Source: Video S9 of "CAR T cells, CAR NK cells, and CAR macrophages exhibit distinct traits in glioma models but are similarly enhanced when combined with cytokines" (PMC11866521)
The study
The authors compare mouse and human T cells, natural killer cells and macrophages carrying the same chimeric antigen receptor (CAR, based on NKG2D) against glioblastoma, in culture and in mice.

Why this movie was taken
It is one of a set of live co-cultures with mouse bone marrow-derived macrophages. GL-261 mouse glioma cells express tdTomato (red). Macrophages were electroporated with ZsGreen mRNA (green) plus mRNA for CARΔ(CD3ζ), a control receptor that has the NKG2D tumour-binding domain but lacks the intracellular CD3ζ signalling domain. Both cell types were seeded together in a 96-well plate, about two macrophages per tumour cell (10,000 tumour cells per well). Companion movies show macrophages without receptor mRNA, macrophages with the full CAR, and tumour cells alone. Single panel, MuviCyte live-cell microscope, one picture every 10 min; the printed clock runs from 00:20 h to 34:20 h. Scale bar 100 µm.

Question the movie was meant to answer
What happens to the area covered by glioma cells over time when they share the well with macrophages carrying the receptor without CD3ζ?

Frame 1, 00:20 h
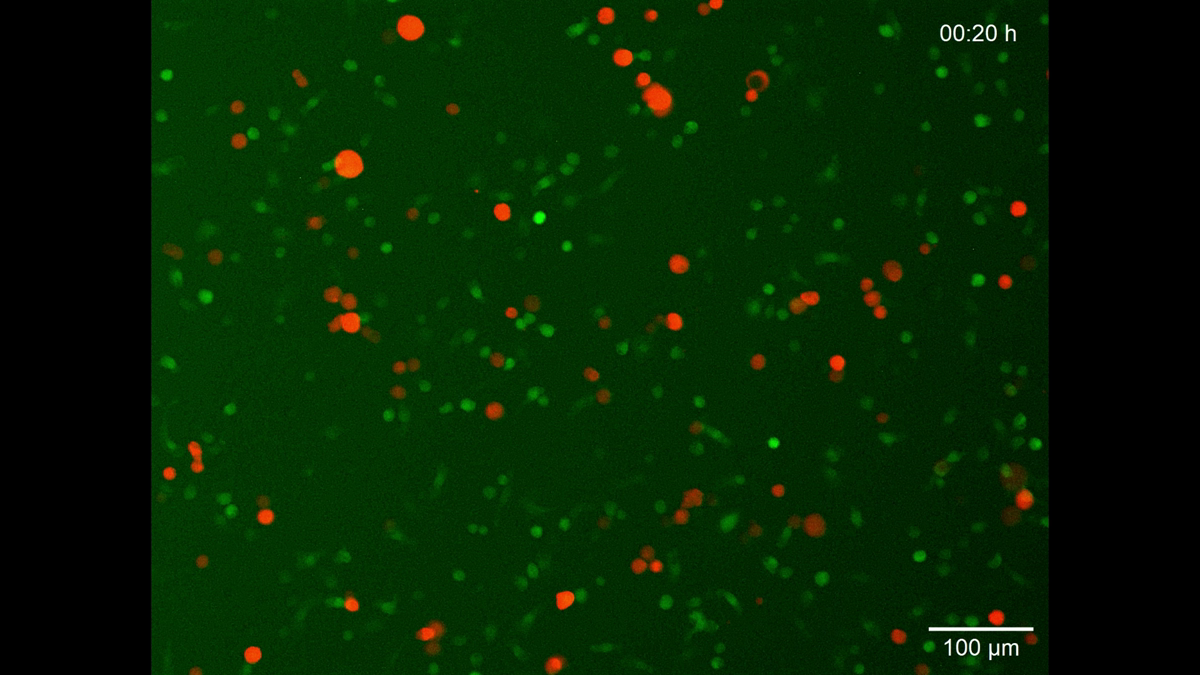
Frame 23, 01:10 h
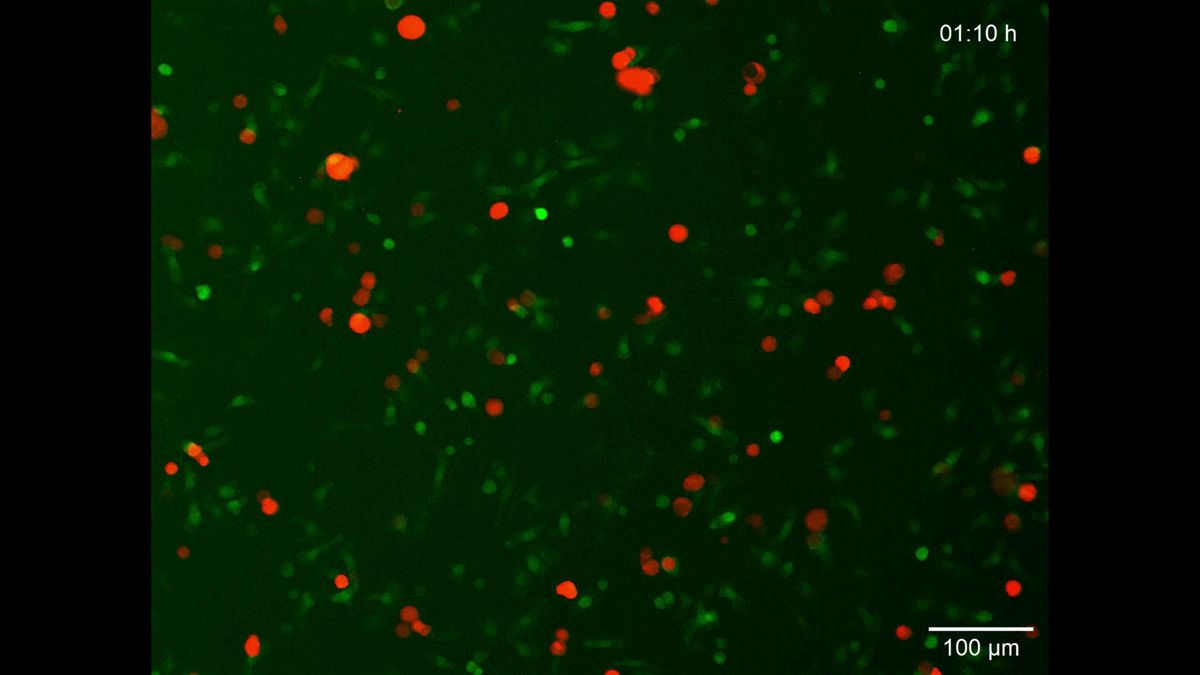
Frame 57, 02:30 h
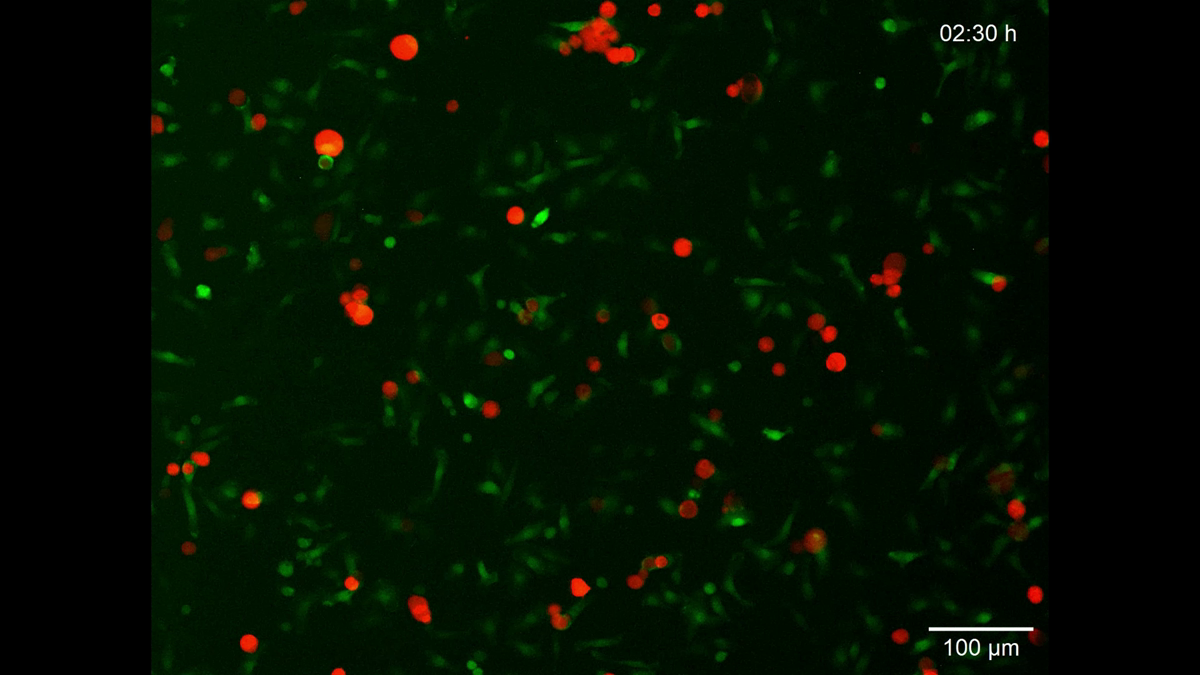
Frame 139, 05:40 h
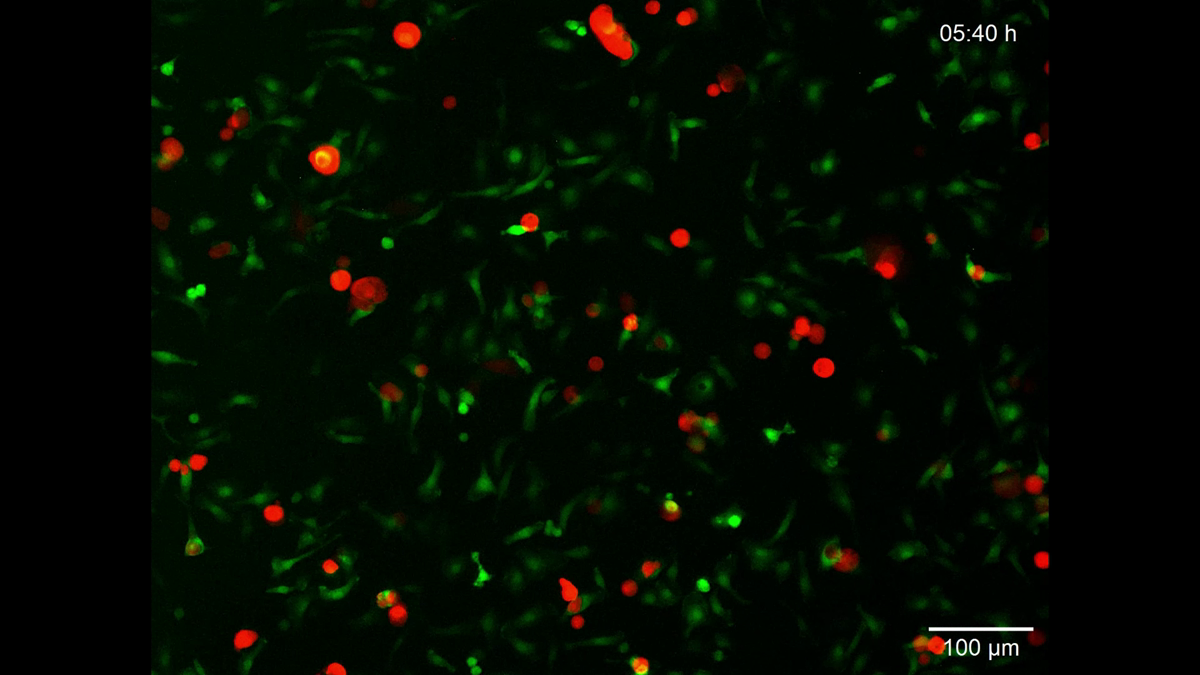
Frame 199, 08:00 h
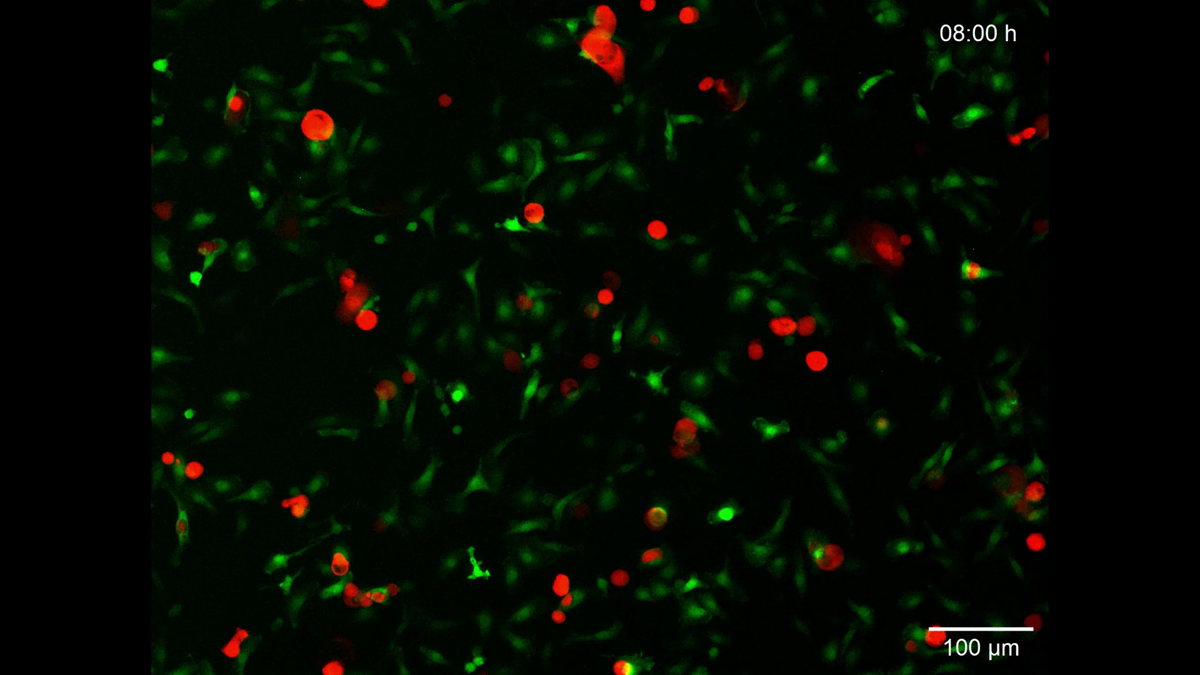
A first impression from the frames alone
A glioma cell that never spreads inflates for 34 h around a growing one-sided cavity. Seen: this cell stays round but widens almost continuously. Against the scale bar it goes from roughly 16 µm to roughly 35 µm across, so its footprint grows about fourfold. A small dark spot near 07:10 h becomes a cavity filling about half the profile, with a sharp, nearly straight border against a bright tdTomato cap. The notes follow the cavity but not the overall swelling. Inference: if the cell stays near-spherical, its volume rises far more than one cell cycle would give, so fluid accumulation (giant macropinosome or vacuole, methuosis-like) or polyploid growth is likely. It also means inflation adds to tumour coverage with neither spreading nor division. Focus or saturation could exaggerate the rim, but the trend is steady over many frames.

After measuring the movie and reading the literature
Round glioma cells balloon around a giant cavity
A mouse brain tumour cell that never flattened doubled its diameter in about 31 hours as a cavity grew inside it; one cell in each of two companion films did much the same, with or without the engineered receptor, and hollow round cells also occur among tumour cells alone.

What could not be tested comes first: there is no z-stack, fluid tracer or DNA stain, so what fills the cavity, true volume and ploidy are inferences.

Many glioma cells in these wells flatten. The chosen cell does not. Tracked through every distinct image it widens from 17.6 to about 36.8 µm by 31 h, then stops. Its footprint grows 4.3-fold, about nine-fold in volume if spherical. A dark spot scored at 7 h becomes a cavity covering half or more of the profile. The first reader was right, except that the start is nearer 17.6 µm and growth plateaus.

Artefacts do not explain it. Edge sharpness is stable and two thresholds agree. The cavity changes direction while the outline stays nearly round, as in a rolling ball and unlike a fixed dent. Red is near the display ceiling, so dilution cannot be judged.

With the same tracker, one CAR-movie cell goes from 13.7 to 24.8 µm and one mock-movie cell from 15.8 to 25.2 µm, each gaining one large cavity. That is three tracked cells in three movies. Among tumour cells alone, a hollow cell was followed but barely grew. At 17.7 h clear cavities were seen by eye in 8-9 of 55 roundish objects: 1-2 of 17, 2 of 16 mock, 2 of 11 CAR, 3 of 11 tumour only. So neither receptor nor macrophage is needed for a hollow cell, though the strong swelling was measured only with macrophages present. Most round cells show no cavity.

Both suggested causes may contribute: red area outside the cavity also rises about 2.6-fold. Lethal vacuolation fits poorly, because three cavity-bearing cells later spread, although rotation could hide a cavity. A swallowed cell stays possible: two objects look like a ball in a ring. Against it, the three tracked cavities grow from almost nothing.

The paper plots confluence and flow cytometry only. The nearest result I opened is the giant unilocular vacuole of detached epithelial cells, protective and reversible on reattachment. It needed an actin drug and secretory-tissue cells. What remains new is a look-alike in untreated mouse glioma cells that also swell. Drug-induced vacuolation of glioma is well known, so I call this a new case of a known kind. Its effect on the paper's measure is small: this cell gives about 4% of the field's gain in red area. A fluid tracer, DNA stain and z-stacks, with and without macrophages, would decide.

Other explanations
1. Cell-in-cell (entosis, or an engulfed dim cell): about 15%. For: a ball inside a ring in one CAR cell and one tumour-only object (CAR 8, tumour-only 8); a macrophage touches the main cell at 4.7 h, before the spot. Against: in 3 tracked cells the cavity grows from almost nothing, and the bright macrophage of the main cell stays outside.
2. Methuosis proper (vacuolation ending in rupture): about 10%. For: giant vacuoles in glioma are its hallmark. Against: no rupture in the main cell over 34 h; 3 cavity-bearing cells spread; no known inducer.
3. Polyploid growth alone: about 5%. For: red area outside the cavity rises about 2.6x and no division is seen. Against: does not make a cavity. May coexist; needs a DNA stain.
4. Artefact (focus, saturation, surface dent): about 5%. Against: stable edge gradient, two agreeing thresholds, changing cavity direction. Green over the cavity after about 31 h is probably an overlying macrophage.
5. Macrophage- or CAR-driven: not supported as a requirement. Hollow cells occur in 3 of 11 tumour-only objects. Cavity and macrophage directions show weak alignment (mean cosine 0.37, one cell, serially correlated). But the strong single-cavity swelling was measured only with macrophages present, so an effect on its extent stays open.

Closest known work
PMC11542918 (passages opened; eLife 2024): nearest. Suspended mammary epithelial cells given an actin-disrupting drug form a giant unilocular vacuole by a macropinocytosis-like route with vacuoles merging; it resists death on detachment and breaks up into smaller vacuoles on reattachment. Same: unattached round cell, one giant vacuole within about a day, survival, later spreading. Differs: needs latrunculin, and reported for secretory-tissue cells but not for the other tissues tried. Left as new: a look-alike in untreated mouse glioma cells, together with swelling to about twice the diameter; identity with that vacuole is untested.
PMC11649232 (not opened, search abstract): commentary on it.
PMC3118192, PMC6335761, PMC4329815 (not opened, abstracts): methuosis, induced vacuolation of glioblastoma and other cells; needs an inducer and is lethal.
PMC4029228, PMC9344088 (not opened, abstracts): polyploid giant glioma cells; the abstracts describe no inflating cavity.
PMC5342458 (not opened, abstract): vacuolation is a well-known response of mammalian cells.
PMC12524069 (not opened, abstract): entosis after detachment, the cell-in-cell rival.

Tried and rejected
First tracker lost the cell at the stage jump, replaced in a check. First survey gave no output. Second survey mixes in text, merged and spreading cells; its rates are not used. Automatic hole count missed the main cell, so its zeros mean nothing. The new count passes that control (main cell scores 205 µm²) but flags 19 of 55 objects, mostly overlaps or spread cells; by eye only 8-9 are clear, unblinded, and it misses known cases (the second main-movie cell, two CAR giants, the mock edge cell). Tumour-only back-track includes a touching neighbour; mock track is unreliable after frame 345. Integrated red (3.2x) not used as protein content: display near saturation. Cavity-macrophage alignment inconclusive. Inflation as a big part of coverage: rejected, about 4% for this cell.

